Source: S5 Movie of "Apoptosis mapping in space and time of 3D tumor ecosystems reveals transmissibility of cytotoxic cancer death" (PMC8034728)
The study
The authors grow human cancer cells in a 3D collagen gel inside a microfluidic chip ("tumor-on-chip"), alone or with other cell types, film them for 2-3 days, and develop software (STAMP) that maps cancer cell apoptosis in time and space.

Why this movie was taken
It is the co-culture of MDA-MB-231 triple-negative breast cancer cells with primary breast cancer-associated fibroblasts (CAFs), about 1 CAF per 6 cancer cells, with no drug; a companion movie adds doxorubicin. Single panel: transmitted light (grey) overlaid with two fluorescence channels. Red is CellTrace, loaded into the cancer cells only, before seeding; the CAFs were not stained. Green is CellEvent Caspase-3/7, a reporter of caspase activity (apoptosis) present in the medium, so it can report on any cell type. Images were taken every hour with a 5X objective; the file has 70 frames. No clock or scale bar is visible in the first and last frames.

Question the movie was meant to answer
How do the cancer cells behave over time in the presence of CAFs without drug, and which cells, if any, show caspase activity, when and where?

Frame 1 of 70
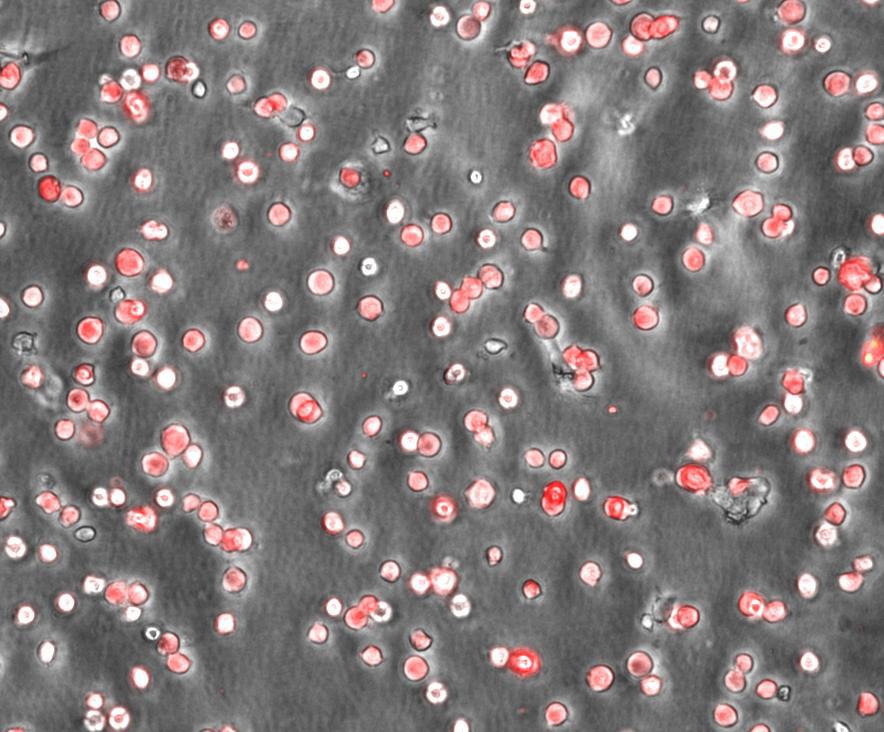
MDA-MB-231 cells are aggressive, mesenchymal-like breast cancer cells. In other collagen cultures they attach through integrins, elongate, and crawl between or degrade the fibres. CAFs are contractile stromal cells that pull on and remodel collagen and secrete factors that can support tumour cell survival and movement. Here the two share a gel without drug, so the movie probes baseline behaviour and spontaneous death. CellTrace binds proteins inside the cancer cells and is halved at each division, so it marks identity and should fade as they proliferate. CellEvent becomes fluorescent when caspase-3/7 cleaves it and its dye binds DNA, in either cell type.

At the start, the cancer cells have barely engaged the matrix: nearly all CellTrace-positive cells are round, single or in small clumps, with few protrusions, as expected soon after seeding. They lie at different depths, which partly explains their differing brightness in transmitted light. The unstained cells are fewer. Some are small and round; others are irregular and ruffled, often touching cancer cells, and are probably CAFs starting to spread, although debris or unlabelled cancer cells are possible. Caspase activity is almost absent: only one CellTrace-positive cell or clump at the field's edge shows a likely signal, so most cells have entered the culture without executing apoptosis.

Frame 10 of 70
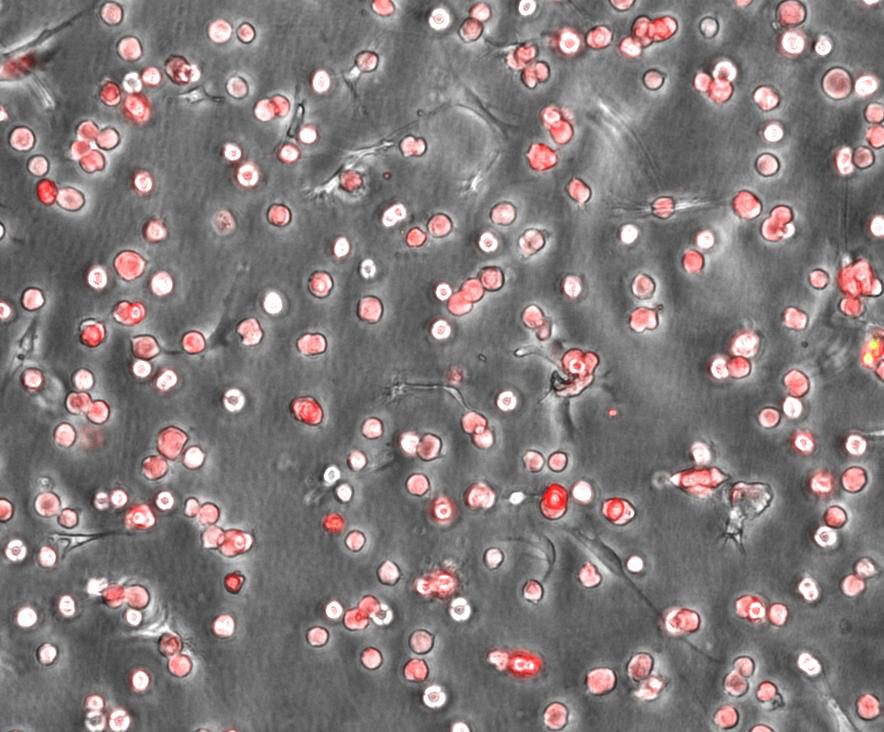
The fibroblasts engage the collagen long before the cancer cells do. Within about two hours, several small, ruffled unstained cells have become spindles, and by nine hours they carry long, thin processes. This strengthens the earlier identification of many of them as CAFs. The speed fits integrin adhesion plus actomyosin traction, a contractile programme CAFs usually bring with them, though force and fibre remodelling are not measured here. They also migrate: one that started beside a cancer cell moves its body away while a long tail still reaches toward that cell. Others stretch along or across cancer cells, but overlap in depth could mimic contact.

Most MDA-MB-231 cells stay round and nearly in place. A few CellTrace-positive cells elongate late, including one near a ruffled unstained cell, so spreading is beginning unevenly; CAF influence is possible but unproven. Some cancer cells become ruffled without caspase signal, so this is probably protrusive activity or division. Clear caspase activity remains confined to the original site at the edge.

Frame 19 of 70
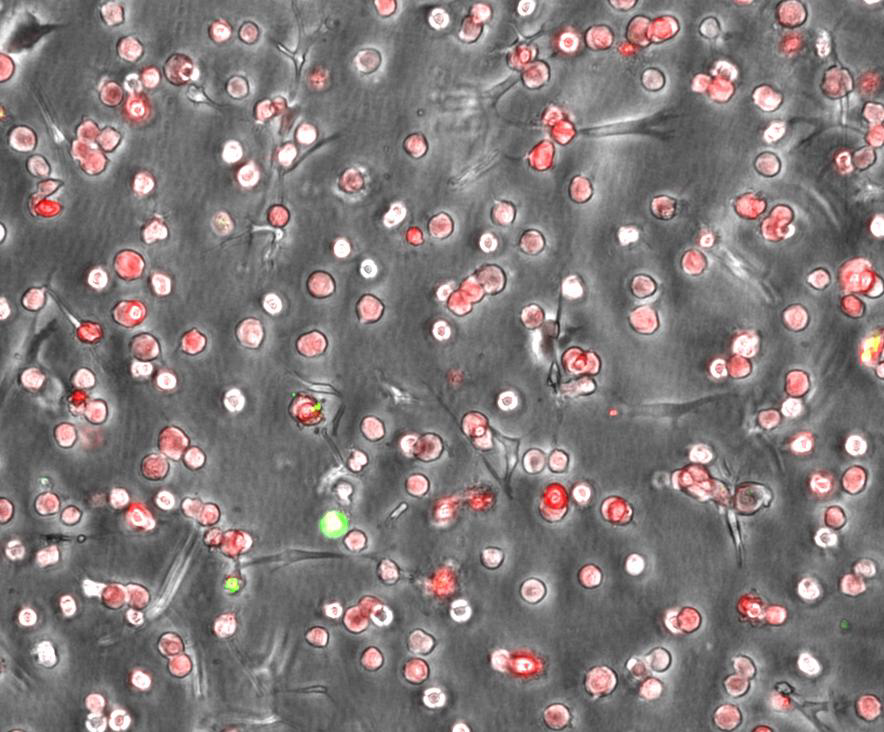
A few MDA-MB-231 cells now activate caspases without drug, one after another, while most stay round and signal-free. The first, already small and dense at the previous frame, becomes positive an hour later. Its signal rises steeply within about three hours and stays high to the end, while most of its CellTrace is gone by about 14 h, which fits secondary necrosis: a leaking membrane would release labelled protein. Its apparent swelling is probably glare. A second compact cell turns positive only at the end, and a third, increasingly blebbed, gains bright specks, perhaps caspase activity in fragments. Shrinkage before signal in the first two fits apoptosis, given the reporter's lag.

Elsewhere a CellTrace-positive cell starts to envelop a compact, intensely labelled neighbour: from about 12 h it narrows, pushes lobes to both sides and bends around it as a crescent, although the neighbour shows no caspase signal. This could be engulfment of a cell already dying.

The CAFs rearrange hourly, extending, retracting and moving between cancer cells. One stretched across a cancer cell leaves it round and in place, so such contacts, if real, can be transient. CAFs pass near the dying cells, but early shrinkage and many unaffected neighbours argue against simple contact killing. No CAF shows clear caspase activity.

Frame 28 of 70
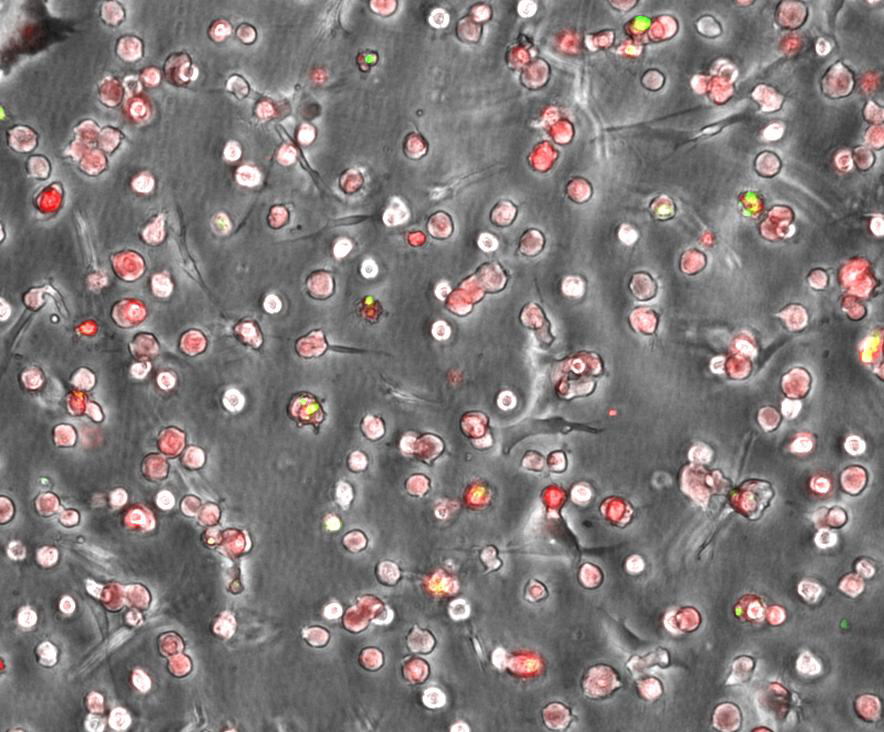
Spontaneous apoptosis spreads to more MDA-MB-231 cells over these nine hours, at scattered sites rather than as a front, and the reporter follows two courses. In one, the signal flares and collapses: the bright cell dims to a small remnant within two hours, and another lights up strongly, then fades to a pale body with little CellTrace. This fits late membrane failure and loss of DNA-bound dye. In the other, cells shrink or bleb and keep bright specks for hours; one round cell condenses two to four hours before its signal appears, so execution precedes the readout. A compact labelled cell gains weak signal that fades again within about five hours. A CAF process had touched it for some four hours, but it had already roughened and condensed before that contact.

The labelled cell that had bent around its compact neighbour now surrounds it almost completely, still without caspase signal, so a cell-in-cell structure is forming between cancer cells. Another labelled cell, pressed against an intensely CellTrace-positive one, becomes a broad fan. The fan carries weak CellTrace, whereas a passing CAF process carries none, so it is probably a spreading cancer cell, perhaps overlapped by a CAF.

Most cancer cells remain round, but more form pointed protrusions. No clearly spread CAF is caspase-positive; one shrunken positive cell has too little CellTrace to identify.

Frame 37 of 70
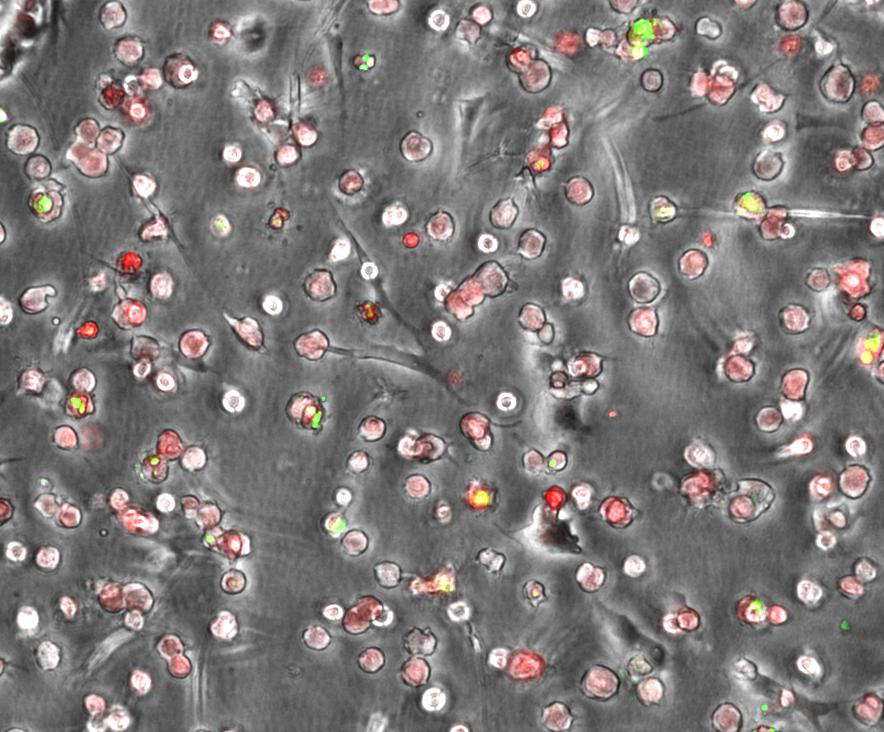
Spontaneous apoptosis continues among MDA-MB-231 cells as separate, unsynchronised events, and one occurs inside or against another cancer cell. The compact, strongly CellTrace-positive cell that its neighbour had surrounded flares with caspase signal within an hour and loses much of its dye. The large pale body left around the positive core is therefore probably the living host cell rather than a swollen corpse, because it keeps changing shape. Part of the signal projects beyond the host, so complete engulfment is not proven. Elsewhere a small round cell blebs and shrinks before faint signal appears. A compact cell turns positive abruptly about two hours before the end, and its signal is already fading. Another cell ruffles, then condenses into a dense ball, still without signal; it is probably dying, with the reporter lagging.

The CAFs keep redeploying, drawing out long, straight processes. One now spans a dying cell, but that cell was caspase-positive hours before the process arrived, so contact cannot have started this death. The strongly CellTrace-positive cell beside the broad fan still shows no signal. Faint specks on or near unstained cells leave open CAF apoptosis or, by guess, captured debris. A few cancer cells elongate, but most stay round and signal-free.

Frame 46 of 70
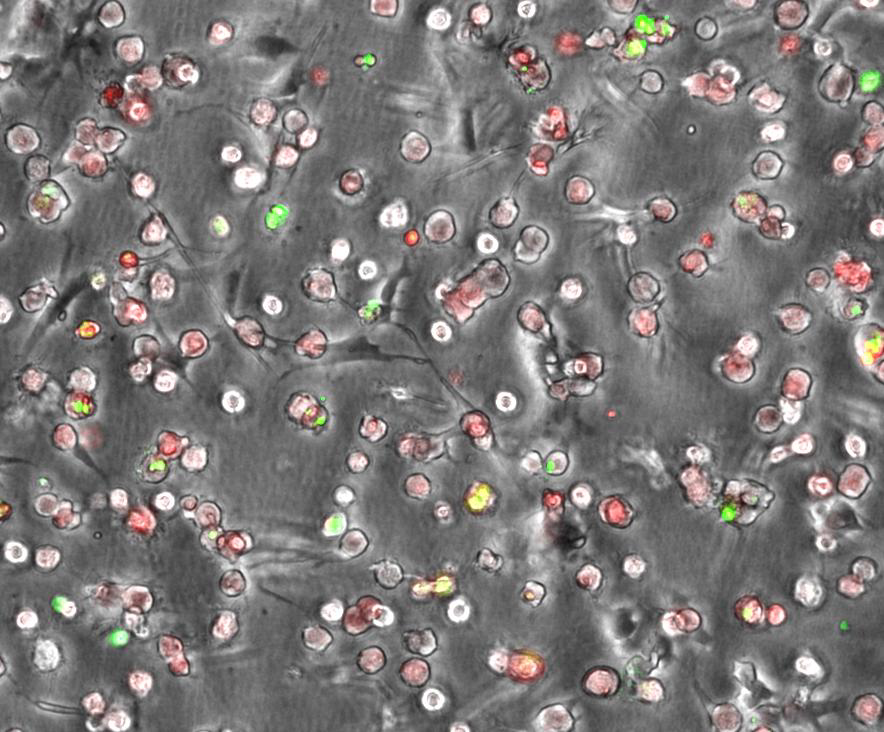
MDA-MB-231 cells keep executing caspases at scattered sites, and reporter signal accumulates because many positive cells stay bright while new ones join them. Several compact cells that still held CellTrace, with little or no signal at the previous frame, become strongly positive within three to eight hours. Most lose dye, but at least one keeps it, so dye loss does not always follow quickly. In one clump, a round labelled cell darkens and shrinks as its signal appears, within two hours, then loses CellTrace over the next three. This fits caspase-driven condensation followed by membrane leakage. It had lain against or within a large, almost unlabelled cell since about 27 h, so contact or engulfment preceded this death without being shown to cause it. Another recent positive loses all signal within about an hour while a CellTrace-positive body remains, so the signal at any moment undercounts past caspase activation.

The CAF that spanned a dying cell withdraws its long process within about two hours and spreads on the other side of a neighbouring cell, while others weave long processes between cancer cells. The strongly CellTrace-positive cell beside the weakly labelled fan shrinks and dims without clear caspase signal; early death, leakage or a focus change could explain this. Most cancer cells remain round and signal-free, and no spread CAF is clearly positive.

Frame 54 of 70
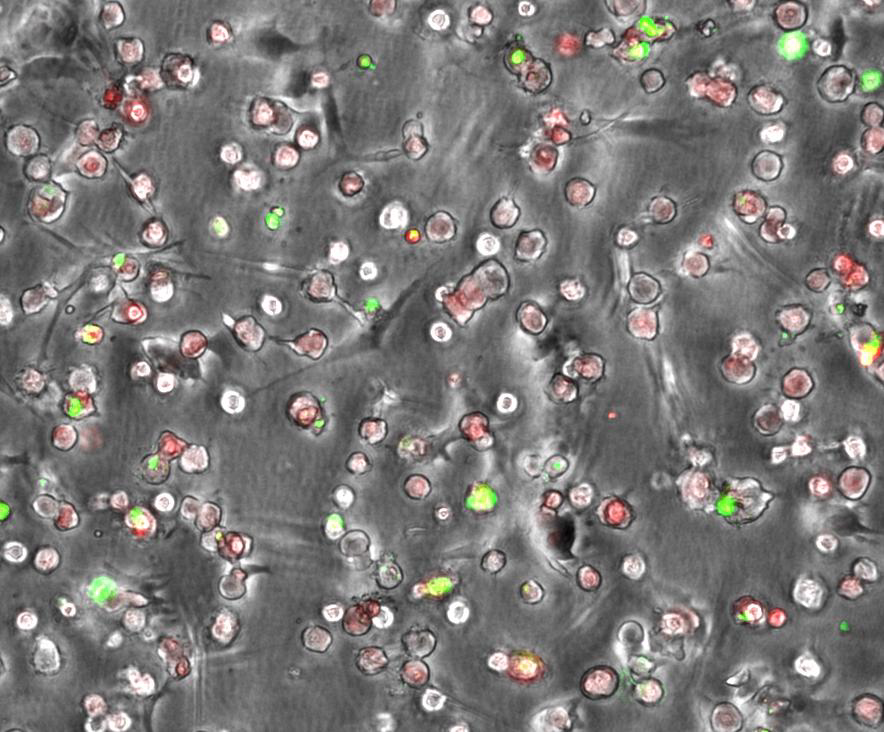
MDA-MB-231 cells keep entering apoptosis at scattered sites, while earlier positives persist or dim. One CellTrace-positive cell shows clear signal within four hours, then flares and loses visible CellTrace over the next one to three; a compact cell beside CAF processes makes the same switch. This repeats the sequence of caspase activation followed by probable membrane leakage. A dimly labelled, granular cell instead erupts into blebs about an hour before faint specks appear beside it. It rounds up again within the next hour and keeps an outline with a few specks, so this may be slow apoptosis, or strong cortical blebbing in a cell that survives and holds positive debris. One pair with little CellTrace roughens, then becomes pale and rounded with weaker signal; its identity is uncertain.

A CAF withdraws the long process it held against a labelled cancer cell within three hours, and that cell stays round and signal-free. Another CAF process passes near a dying cell that was already positive. CAFs thus remain motile amid this death, without clear caspase activity in any spread CAF, and many cancer cells persist beside them.

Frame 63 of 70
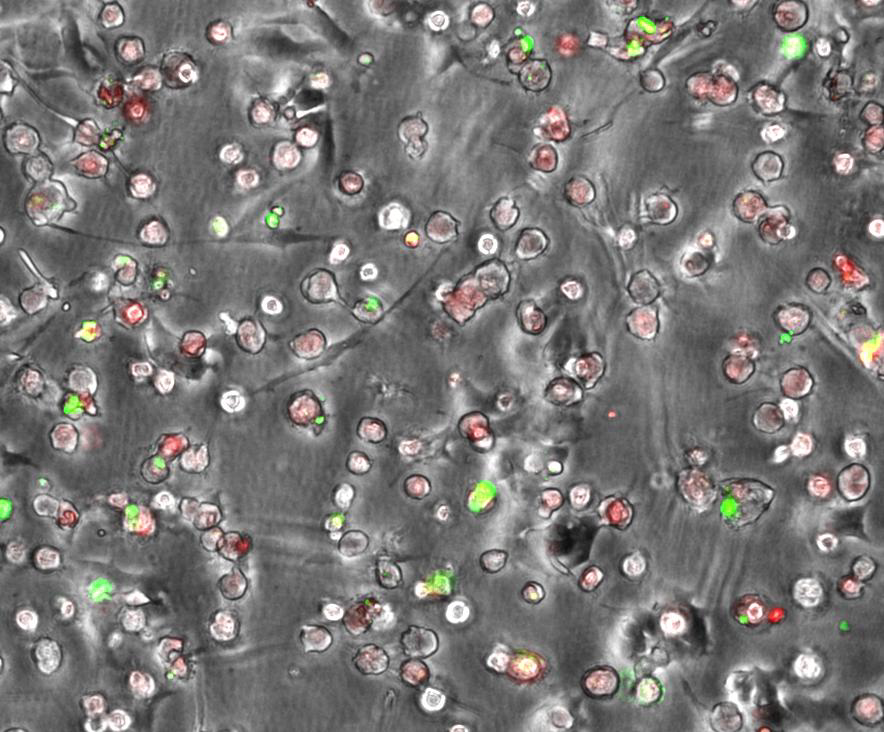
MDA-MB-231 cells keep dying singly without drug, and the newest deaths are mostly fragmentation rather than bright flares. A large, weakly labelled round cell breaks into a dark, granular cluster within about five hours, with little caspase signal. Two labelled cells elsewhere turn granular and gain only small specks late in the interval. This fits apoptotic blebbing that divides the DNA-bound reporter among small bodies, so signal brightness is a poor measure of how far death has advanced. Older deaths continue to lose signal: one strongly positive cell disappears from the reporter channel, and another loses CellTrace as its body becomes ragged, probably through leakage and breakdown.

The CAFs stay mobile. One withdraws a broad process from a labelled clump within about five hours, while another extends a long process beside the cancer cells. A ruffled, probable CAF gathers around a round CellTrace-positive cell that remains signal-free, again arguing against simple contact killing. No clearly spread CAF is caspase-positive, and most cancer cells remain round and signal-free.

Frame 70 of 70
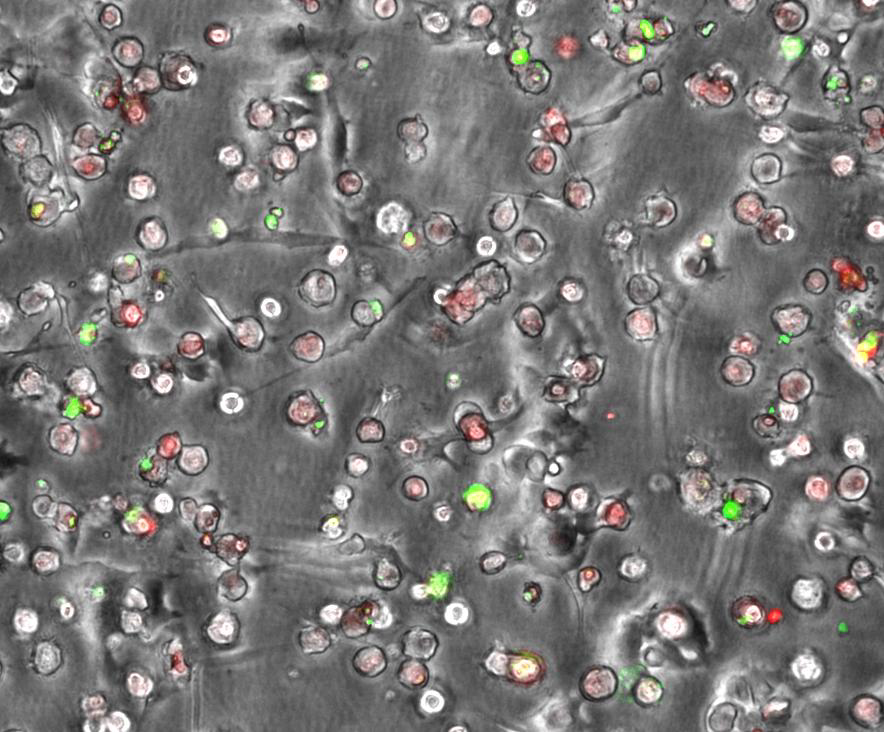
Spontaneous apoptosis continues to the end as single, scattered MDA-MB-231 deaths. A weakly labelled cell already dark and granular at the previous frame gains faint specks first and bright ones only after about four hours, confirming that demolition can precede a detectable reporter signal. Two round cells shrink into dense bodies with only small specks, while an older, strongly positive cell fades to scattered remnants, so the final frame undercounts total deaths. The large, pale cancer cell that had wrapped around a dying neighbour still holds residues of it and still pushes out a protrusion some 37 h after that neighbour's caspase flare, so the host has probably survived. Within it, faint specks give way to one compact positive body at about 67 h. This could be engulfed residue moving into focus or, as a guess, the host's own nucleus starting to die.

The CAFs remain motile: one withdraws a bridge between cancer cells within about four hours. A long process beside a weakly labelled cell extends, then shortens and thickens; its owner is uncertain. Most cancer cells finish round and signal-free, and no clearly spread CAF is caspase-positive. Without a cancer-only comparison, this movie cannot show whether CAFs alter the death rate.

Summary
MDA-MB-231 cells and CAFs share a collagen gel but behave very differently. At 0 h nearly all cancer cells are round and caspase signal is almost absent. By about 9 h CAFs have spread into spindles, probably through integrin adhesion and actomyosin traction. They then extend, retract and migrate among the cancer cells to 69 h, while most cancer cells stay round and nearly in place. A minority elongate, and at least one broad, spread body carries weak CellTrace, so not every spread cell is a CAF.

By 18 h a few cancer cells have activated caspase-3/7, and from 36 h positive sites are scattered across the field. Deaths are asynchronous and follow two main courses: a bright flare with CellTrace loss, fitting membrane leakage, or shrinkage and blebbing that leave small positive specks. One compact cancer cell is wrapped by a labelled neighbour before its caspases fire. The reporter often lags visible demolition, and some positive cells dim within hours, so total signal levels off near 55 h although new sites keep appearing. Total CellTrace is stable for about 18 h, then falls to some 40% of its starting value without an obvious population doubling. At 69 h many cancer cells remain signal-free.

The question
The movie answers partly. Without drug, most cancer cells remain round and signal-free among motile CAFs, while a growing minority dies singly. Caspase signal is nearly confined to one edge site at 0 h (frame 1), appears at about eight sites by 18 h (frame 19), and is scattered by 36–69 h (frames 37, 54 and 70). Most identifiable positive cells carry or had carried CellTrace. No clearly spread CAF is positive, but weakly labelled bodies and specks near unstained cells leave CAF death possible. Many cancer cells touched by CAFs survive, which argues against simple contact killing, although contact preceded signal in at least one cell. In the companion cancer-only movie, cells also stay mostly round and die singly, with about 28 positive sites in total per 100 starting cancer cells, against about 31 here and 41 with CAFs plus doxorubicin. These are rough counts from one field each, so they show no clear CAF effect on spontaneous death but cannot exclude one.

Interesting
1. One cancer cell is compact and intensely CellTrace-positive from about 9 h, shows no sustained caspase signal until 43 h, and is strongly positive by 53 h while keeping its dye. Another shows weak signal at 21–25 h that fades and returns from about 39 h. This could be a prolonged pre-death state, caspase-independent death or delayed reporting. The sequence is fairly certain; the cause is not. Test with annexin V, a membrane-impermeant DNA dye, a FRET caspase sensor and a caspase inhibitor.

2. Survivors lose CellTrace, here and in the cancer-only movie, and a small sample of isolated round cells widens by roughly a fifth, without obvious doubling. Steady bleaching fits poorly with the flat first 18 h of total signal. Growth with delayed division is possible, but so are dye turnover, leakage from dying cells or focus changes. Confidence is moderate for fading, low for growth. Test with a FUCCI cell-cycle reporter, EdU, 3D volume measurements and a bleaching control.

3. Between about 12 and 27 h a labelled cancer cell narrows, bends around and surrounds a compact labelled neighbour, whose caspases flare at 30 h; the host keeps changing shape and holds residues to 69 h. This looks like cell-in-cell engulfment between cancer cells. Cancer and normal tissue cells can engulf dead cells (PMC6695441), whereas entosis is described as non-apoptotic (PMC10190626), so uptake of an already dying cell is the likelier guess. The wrapping is fairly certain; complete internalisation is not. Test with differently labelled cancer cells, confocal imaging and a pH-sensitive engulfment dye.

